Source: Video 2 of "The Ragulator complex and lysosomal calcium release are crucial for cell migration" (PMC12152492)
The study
The authors test whether calcium released from lysosomes through the channel TRPML1 plays a part in leukocyte movement, using drugs that act on the channel in cultured cells.

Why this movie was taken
It is one of a set of four comparing treatments: DMSO (control), MLSA-1 (TRPML1 agonist), MLSI-3 (TRPML1 antagonist) and blebbistatin (myosin II inhibitor). This one is MLSA-1, 8 µM, given for 2 h before and also during filming. The cells are wild-type mouse bone marrow-derived dendritic cells, treated with LPS, in a 1.5 mg/ml type I collagen gel in a chemotaxis slide, with the chemokine CCL19 (5 µg/ml) on one side; which side is not stated. Single greyscale panel; no fluorescent marker is described for this movie. One frame per minute, 61 frames; no clock or scale bar is visible in the frames shown.

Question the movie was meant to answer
How do dendritic cells move, and what shapes do they take, in a 3D collagen gel with CCL19 when TRPML1 is pharmacologically activated?

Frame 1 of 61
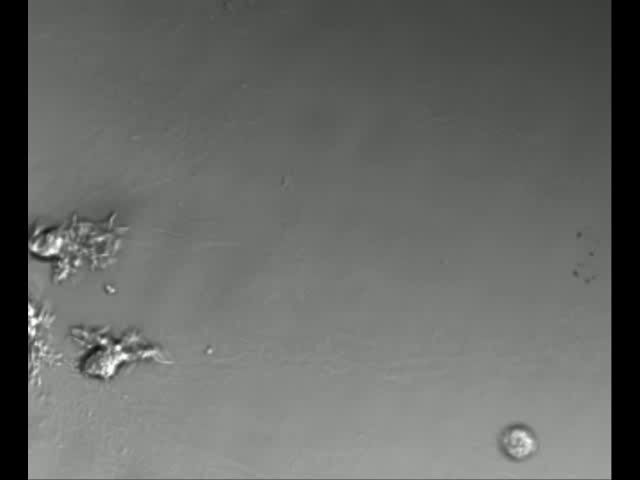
These are LPS-matured dendritic cells in a collagen mesh, the kind of cell that carries antigen from tissue to lymph node. Such cells sense CCL19 through CCR7 and crawl in an amoeboid way: actin polymerization pushes veils and dendrites out in front, while myosin II contracts the rear and helps squeeze the bulky nucleus through the pores. In earlier work on mature dendritic cells, calcium leaving lysosomes through TRPML1 supported myosin II activity at the rear and fast, directed movement. Here MLSA-1 has already held the channel under agonist for two hours, so the movie asks how cells move and shape themselves with that pathway driven; neither lysosomes nor calcium can be seen directly.

At the start, the cells differ in state. Two dendritic cells, with part of a third, are heavily ramified. One has a compact body with a broad, branched crown of protrusions on the side facing open gel, suggesting front-rear polarity. Its neighbour spreads dendrites in more than one direction, one drawn out into a thin tip, so its axis is less settled. A distant cell is round and smooth, with no visible protrusions; it may be unpolarized, poorly activated or dying. One frame cannot show which way any cell is travelling, or where the CCL19 source lies.

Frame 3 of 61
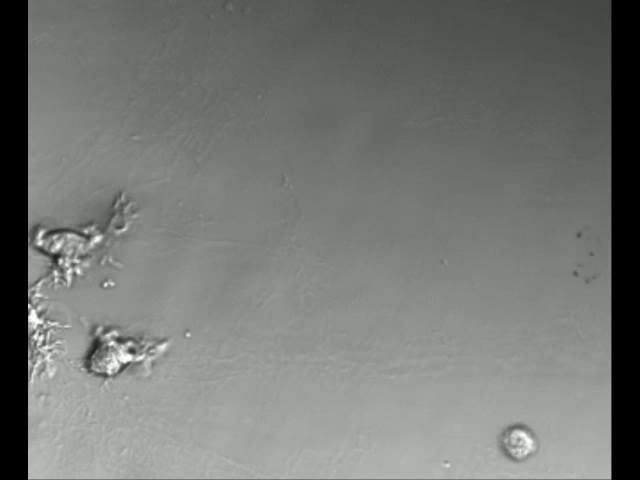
The upper dendritic cell is now crawling toward the open gel, in a step-like way. In the first minute its body stayed put while the crown reorganized into a few longer arms. In the second, the body stretched forward into the space the crown had occupied while its rear edge stayed where it was, with one long branch ahead and a tuft at its side. This supports the polarity suggested earlier. Actin-driven arms probably probe several pores before one path wins, and myosin II contraction would then be expected to bring the rear and nucleus forward. A thin process also bridges to the partly visible neighbour; the frames do not show which cell made it.

The lower cell has lost most of its backward-pointing dendrites while keeping a forward arm with a faint veil, and its body has shifted only slightly. Its axis is settling toward the same side, which may be the CCL19 side. The round cell remains inactive. Without the control, none of this can be credited to MLSA-1.

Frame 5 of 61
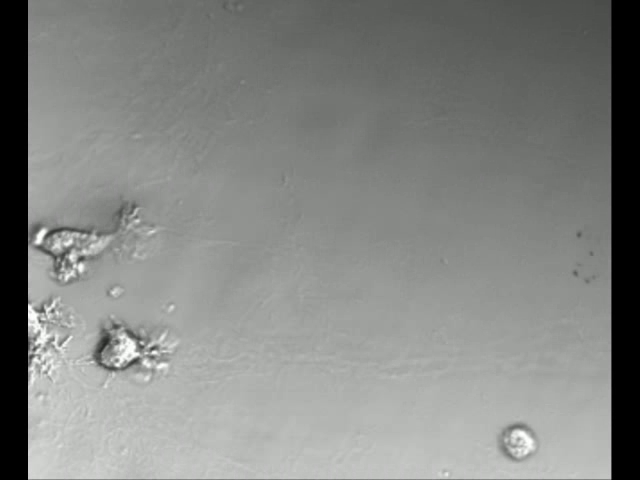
The upper dendritic cell is now committing its bulk to one of two competing arms. Its rear end has stayed put, but cytoplasm has flowed into the forward arm, so the body now tapers smoothly into it. The arm's tip has opened from a narrow tuft into a faint, broad veil, probably branched actin spreading through several pores. The side tuft lengthened for a minute, then shortened into a compact knob. Front extension with a stationary rear suggests that the next rear contraction has yet to come. The bridge to its neighbour is gone.

The lower cell moves differently: its rounded body creeps forward by a fraction of its length while its single arm splits into a spray beyond a narrow neck. That neck may mark a tight pore that the nucleus has not yet entered. Fine straight threads behind it could be retraction fibres, neighbouring processes or tensed collagen. The neighbour keeps remodelling its dendrites; the round cell remains inactive.

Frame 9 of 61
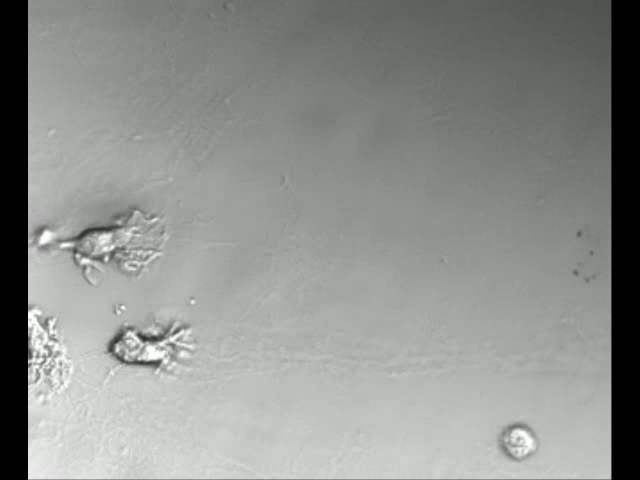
The upper dendritic cell is now bringing its body up behind its front, but its rear tip is still held. Over four minutes its cytoplasm drains forward and the back narrows from a broad cone to a thin tail, ending in a bright knob that has barely moved. Myosin II contraction probably drives this emptying, while adhesion or a tight pore holds the tip. Meanwhile the leading edge gains little ground and widens into a ruffled fan. The competing side arm has collapsed, leaving only a slender curved process near the rear, so one front now dominates.

The lower cell's neck persists for two minutes, then widens as the body pours through, turning a round cell with a spray into an elongated one with forked dendrites. This fits a bulky organelle, probably the nucleus, clearing a constriction, though the nucleus cannot be resolved. A fine curved thread trails behind it as it advances, making a retraction fibre more plausible, though pulled collagen remains possible. The round cell stays inactive.

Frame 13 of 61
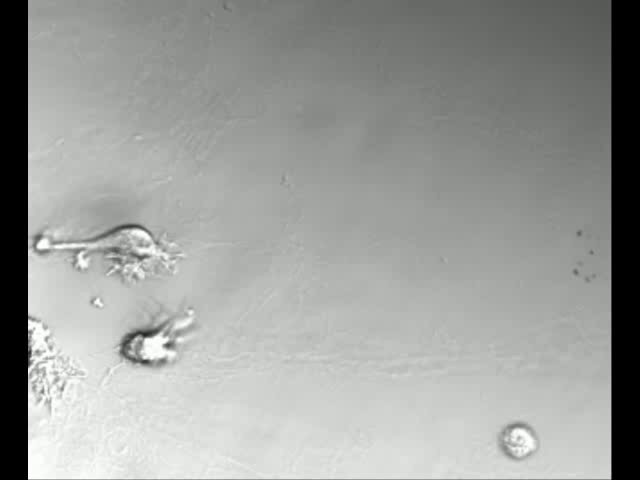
The upper dendritic cell keeps moving its bulk forward without freeing its rear, so it stretches. Its body advances by about a body length, yet the terminal knob hardly moves and the tail between them thins and roughly doubles in length. Rear release now seems to limit this cell: squeezing or forward pull moves the cytoplasm, but the anchor, by adhesion or a snagged bulky end, holds. In other work, leukocytes with weak myosin II also trail long tails, so this cell does not simply show the strong rear retraction one might expect from the agonist.

The front was less settled than I suggested earlier: the fan had two lobes. The body fills the upper one, whose edge then becomes smooth, while ruffling concentrates below and ahead, so protrusion is being redirected.

The lower cell creeps forward and shortens as its forward spray gives way to a few thicker arms, some out of focus and probably probing in depth. The curved thread behind it stays put, compatible with collagen or a fibre left behind. The round cell stays inactive.

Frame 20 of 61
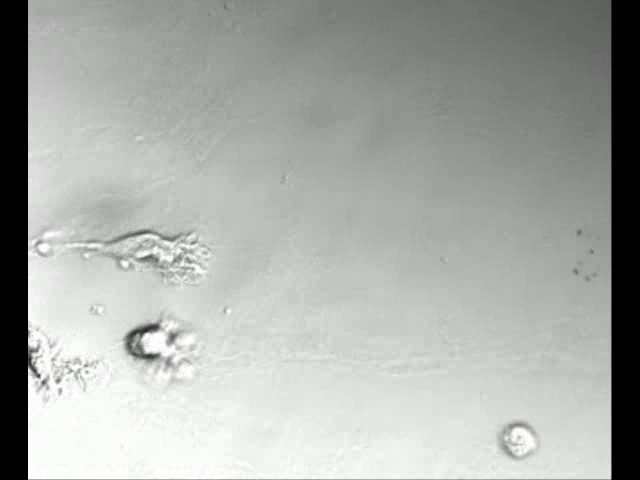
The upper dendritic cell's rear stays anchored over these seven minutes, and protrusion outpaces movement of the body. The terminal knob stays put and the tail remains, with the old side arm reduced to a bead. Only in the last minute does the stretch of tail beside the knob thin abruptly to a faint strand, so cytoplasm has drained from the anchored end and the hold may be starting to fail. Meanwhile the ruffles beneath the body give way to a front directly ahead, and the body finally flattens as cytoplasm drains into it. Clear, thin sheets appear at the front and flank within a minute, and the flank sheet collapses to a knob a minute later. This is probably quick trial-and-error by branched actin, with only some veils finding space to persist.

The lower cell hardly advances. It withdraws its oblique arm, then splays others to both sides, ending with thick, blurred lobes. It may be searching for a pore wide enough for its nucleus, out of the focal plane.

The partly visible neighbour gathers its broad fan into a forward arm. All three active cells now share an axis, strengthening the case for a common cue, probably CCL19. The round cell stays inactive.

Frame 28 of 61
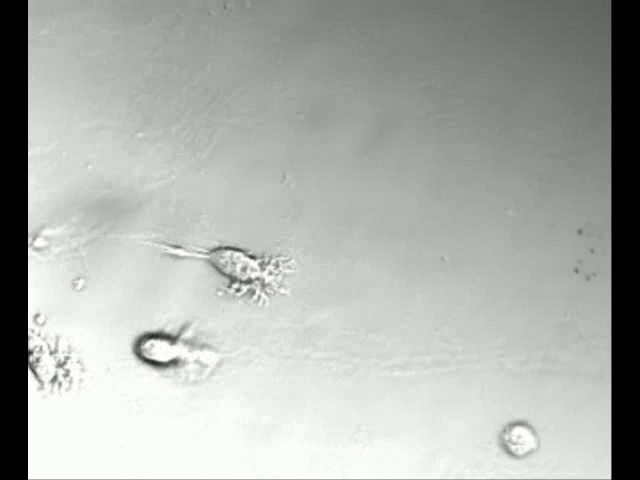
The upper dendritic cell finally lets go of its anchor, and its back catches up with its front. Release comes in steps. Over the first three minutes a gap spanned only by fine strands opens between the terminal knob and the tail, while the tail end lingers nearby, a second tail prong is drawn out beside it, and the crown opens into lobes ahead and to both sides. Between frames 24 and 25 the tail end springs forward by roughly one round-cell diameter, and by frames 27-28 the stretched body has rounded into a compact oval. The front advances fairly steadily throughout, so the tether held back the rear more than protrusion. Stored tension and myosin II contraction probably both drive the recoil. The knob stays behind, so it is either a cell fragment torn off at the anchor or a separate object the tail was stuck to. Fine threads fan out near it where none showed before, probably retraction fibres or collagen pulled into line. The upper lobe then withdraws, leaving dendrites ahead and on the lower flank.

The lower cell's body barely advances, but it replaces its splayed lobes with one main forward arm and a slim side dendrite. The neighbour repeatedly extends and withdraws its forward arm, ending as a bushy tuft, so my earlier claim of a shared axis was too strong for it. The round cell stays inactive.

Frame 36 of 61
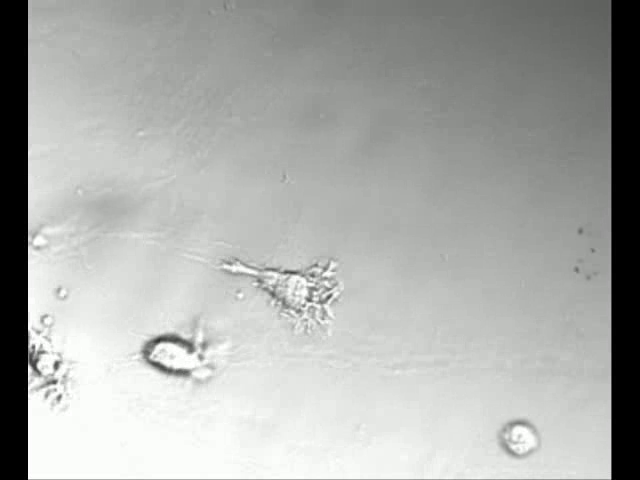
The upper dendritic cell repeats its cycle of front first, rear later, but now resolves it within minutes. Until about frame 33 its crown pushes ahead and down the flank while the body rounds up and creeps forward. The tail tip scarcely moves, so the rear that had left the knob has caught again at a new place. Between frames 34 and 35 the tip jumps forward by about one round-cell diameter and the tail shortens. The body then pours into the crown, which becomes a broad triangular fan. Stored tension, probably with myosin II contraction, fits this recoil within a single minute; faint threads left along the track may be retraction fibres or collagen aligned by pulling.

The lower cell's arms keep being replaced without much ground gained, but its body lengthens and fills the base of its front, perhaps as the nucleus edges into a pore. The neighbour's fan withdraws and turns sideways, further weakening the idea of a shared axis. The round cell stays inactive.

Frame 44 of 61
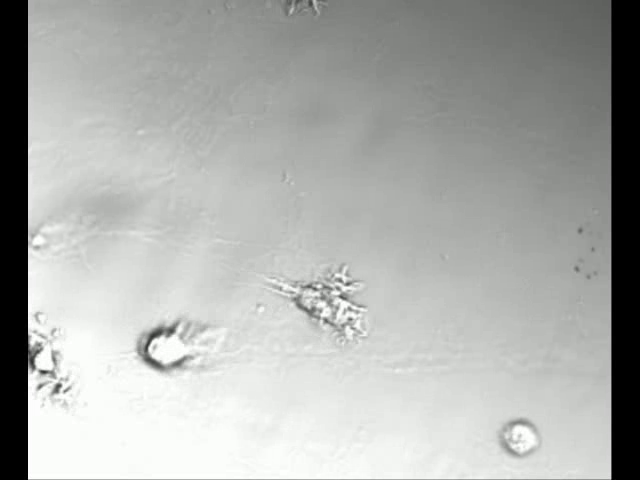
The upper dendritic cell now lets its rear follow in smaller steps, so front and rear keep pace overall, though not smoothly. In the first minute the tail recoils again, by about two-thirds of a round-cell diameter. Its fine end then holds for about six minutes while the body creeps on and the tail lengthens, and in the last minute it slips forward and shows two prongs. Meanwhile the body tightens into a smooth oval behind a narrowing crown that puts out one pointed arm ahead. By frame 43 that arm has given way to a lobe toward the lower flank, and cytoplasm then enters it, leaving two lobes with a cleft between them. Rear myosin II contraction probably rounds the body while actin tests routes, and the cell turns slightly. One straight thread it has just passed already lay ahead of it in the first minutes, so that one is gel collagen rather than something the cell left behind.

The lower cell rounds up again, slips back slightly and swaps oblique arms for forward ones, so my suggestion that its nucleus was entering a pore is not supported. The neighbour keeps its dendrites turned sideways. A newcomer's dendrites enter from beyond the upper border, roughly perpendicular to the upper cell's path, but its direction is unclear. The round cell stays inactive.

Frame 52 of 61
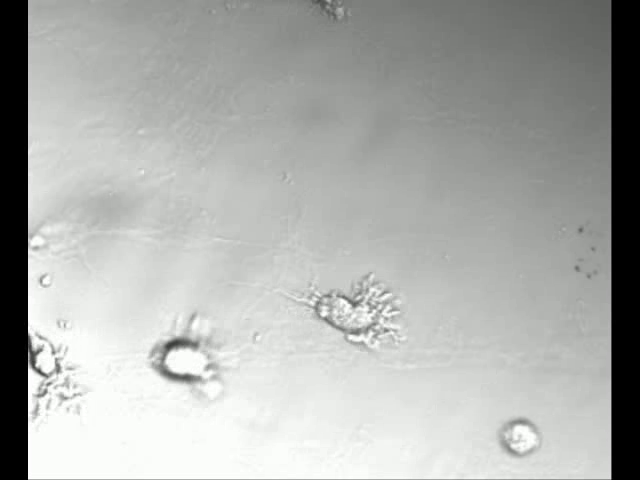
The upper dendritic cell keeps advancing while it decides between two lobes, with its rear lagging only a little. For about three minutes the lower-flank lobe leads, drawing cytoplasm toward it. The cell then sends arms more directly ahead, and by frame 52 the paired lobes have become one broad, many-branched crown. Actin-driven arms are probably reselecting the route without a pause. The body behind them is long and indented rather than a smooth oval, which may mark a narrow pore, though the nucleus cannot be resolved. The base of the forked tail is carried forward, but from about frame 48 its longer prong keeps its tip nearly in place and thins. Short processes also sprout from the rear flank at about frame 50, and one of them stays where it was planted while the cell moves on.

The lower cell now gains about half a round-cell diameter. It withdraws its oblique arm, its body becomes pointed at the rear, and new arms splay ahead and to the lower flank before the body rounds again. Late spikes on the opposite flank show that its front is still unsettled.

The newcomer's tuft shifts along the upper cell's direction and reaches deeper into view until about frame 50, then begins to draw back, so whether it follows the same cue is unclear. The neighbour still spreads sideways; the round cell stays inactive.

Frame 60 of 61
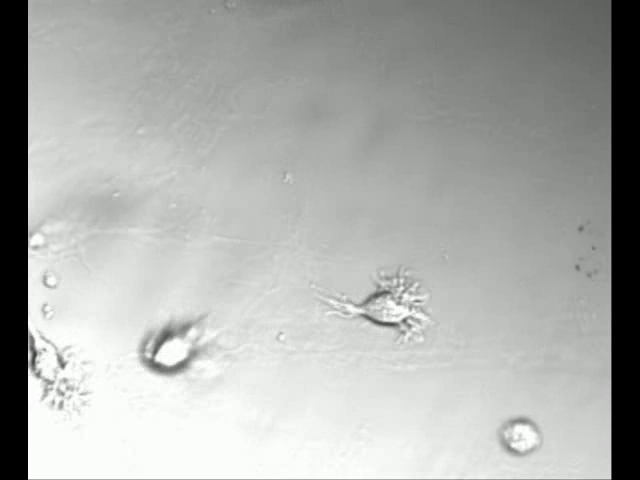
The upper dendritic cell swaps one rear attachment for another. Between frames 53 and 54 its old tail prong lets go, but the slim process planted on its rear flank keeps its tip in place. As the cell moves past, that process is drawn out behind it and becomes the longest prong of the tail, and the body narrows and tapers into it. The rear is therefore tethered at new points as the cell advances, not only at an original anchor. The crown, after a brief curled process at frame 53, gains ground until about frame 57, then stalls and splits into two tufts as the body moves up between them. The tufts may be competing routes around a collagen obstacle.

The lower cell loses its recent gain. It creeps forward until about frame 56 and by frame 58 stretches a long arm ahead. That arm is then lost, and within two minutes the body shifts back by about two-thirds of a round-cell diameter, past where it started, while its arms swing obliquely toward the upper flank. A failed front may have lost its grip and let tension pull the body back.

The newcomer's dendrites leave view, so its direction stays unresolved. The neighbour remodels its fan; the round cell stays inactive.

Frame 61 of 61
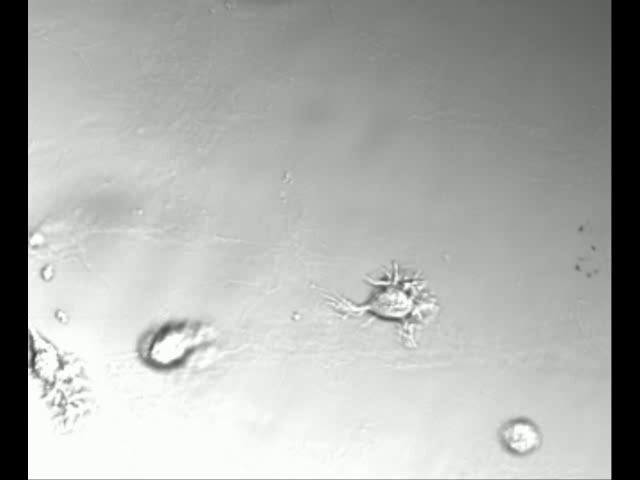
The upper dendritic cell ends the movie still choosing its route while its rear remains held. In this last minute its two tufts separate into a few longer arms toward the upper flank and a small stalked tuft on the lower flank. A thin veil spreads directly ahead between them, so my idea that the tufts were skirting a collagen obstacle is weakened. The body edges forward and rounds slightly, and one tail prong draws in while the longest keeps its tip in place, suggesting that rear attachments yield separately.

The lower cell gathers its oblique spray into one thick arm and its body lengthens toward it without advancing, probably another trial front. The neighbour's fan reaches farther sideways; the round cell stays inactive.

Over the hour, one cell migrated persistently by repeated stretch and release, while the others mostly reshaped in place. Whether MLSA-1 changed this needs the DMSO comparison and many more cells.

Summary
Mature dendritic cells sense CCL19 through CCR7. In general, actin builds exploratory dendrites and veils in front, while myosin II contracts the rear and helps move the nucleus through collagen pores. In other work, lysosomal calcium released through TRPML1 supports that rear contraction [PMC8487646], and blocking myosin II slows mature dendritic cells in collagen without abolishing their direction [PMC6474329]. None of these molecules is visible here.

The upper cell polarized early and migrated throughout, its body travelling roughly nine round-cell diameters. From about 4 to 19 minutes its front advanced while its rear stayed held, drawing out a long tail. The tail then thinned away from its anchor knob and recoiled at about 24 minutes. A second hold ended in one jump at about 34 minutes. Later holds were milder: the tail slipped at about 36 and 43 minutes, its longer prong let go at about 53, and a process planted on the rear flank became the next tether. Net progress was slowest in the last quarter.

The lower cell squeezed forward during the first 8 minutes, then crept and mostly stalled while still replacing its arms, and was pulled back near the end. The partly visible neighbour remodelled nearly in place, and the round cell stayed inactive.

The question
The movie answers this partly. Under MLSA-1, one cell can move persistently on a gently curving path, alternating a stretched form with a long tail (frames 13 and 33) and a compact body behind a branched crown or lobes (frames 44 and 61). Other cells in the same field keep protruding with little travel (lower cell, frames 28–61) or stay round, so the agonist does not impose one shape or speed.

Long tails are not special to MLSA-1. In the DMSO movie, one cell trailed a tail whose tip stayed put for most of an hour before recoiling, and its body moved only two to three cell diameters in its first hour, assuming similar magnification. In the MLSI-3 movie, the cell kept its rear tip fixed throughout and split into several long-stalked arms. In the blebbistatin movie, cells were drawn out into very long, thin forms and hardly moved. The upper cell here travelled farther and released its rear sooner than that control cell, which is the direction expected if TRPML1 aids rear contraction. With one followed cell against another, it remains a hint, not a treatment effect. Chemotaxis is plausible but unproven, because the CCL19 side is unknown and only one cell travelled far.

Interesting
1. The terminal knob stays near the starting point after the tail leaves it (frames 28–61). It could be a torn-off cell fragment, which might carry membrane or antigen, or a separate object that snagged the tail. I am unsure which. A membrane dye, a viability dye and collagen reflection imaging would separate these.

2. Fine threads mark the upper cell's track long after it passes (frames 44 and 61), and they seem to have more than one origin. One straight thread already lay ahead of the cell in the first minutes, so it is pre-existing collagen. Those near the knob appeared only as the tail let go, so they may be retraction fibres or collagen aligned by pulling. Reflection imaging with labelled membrane would separate these, and tracking later cells would show whether they follow the threads.

3. The lower cell uncouples protrusion from travel: its arms turn over for about 40 minutes around a defocused body that gains less than one cell diameter and then loses it. Its nucleus may be blocked by small pores, it may be moving in depth, or its rear contraction may be weak. The stall is clear, its cause is not. Z-stacks with a nuclear dye and a myosin II reporter, in gels of different pore size, would distinguish these.

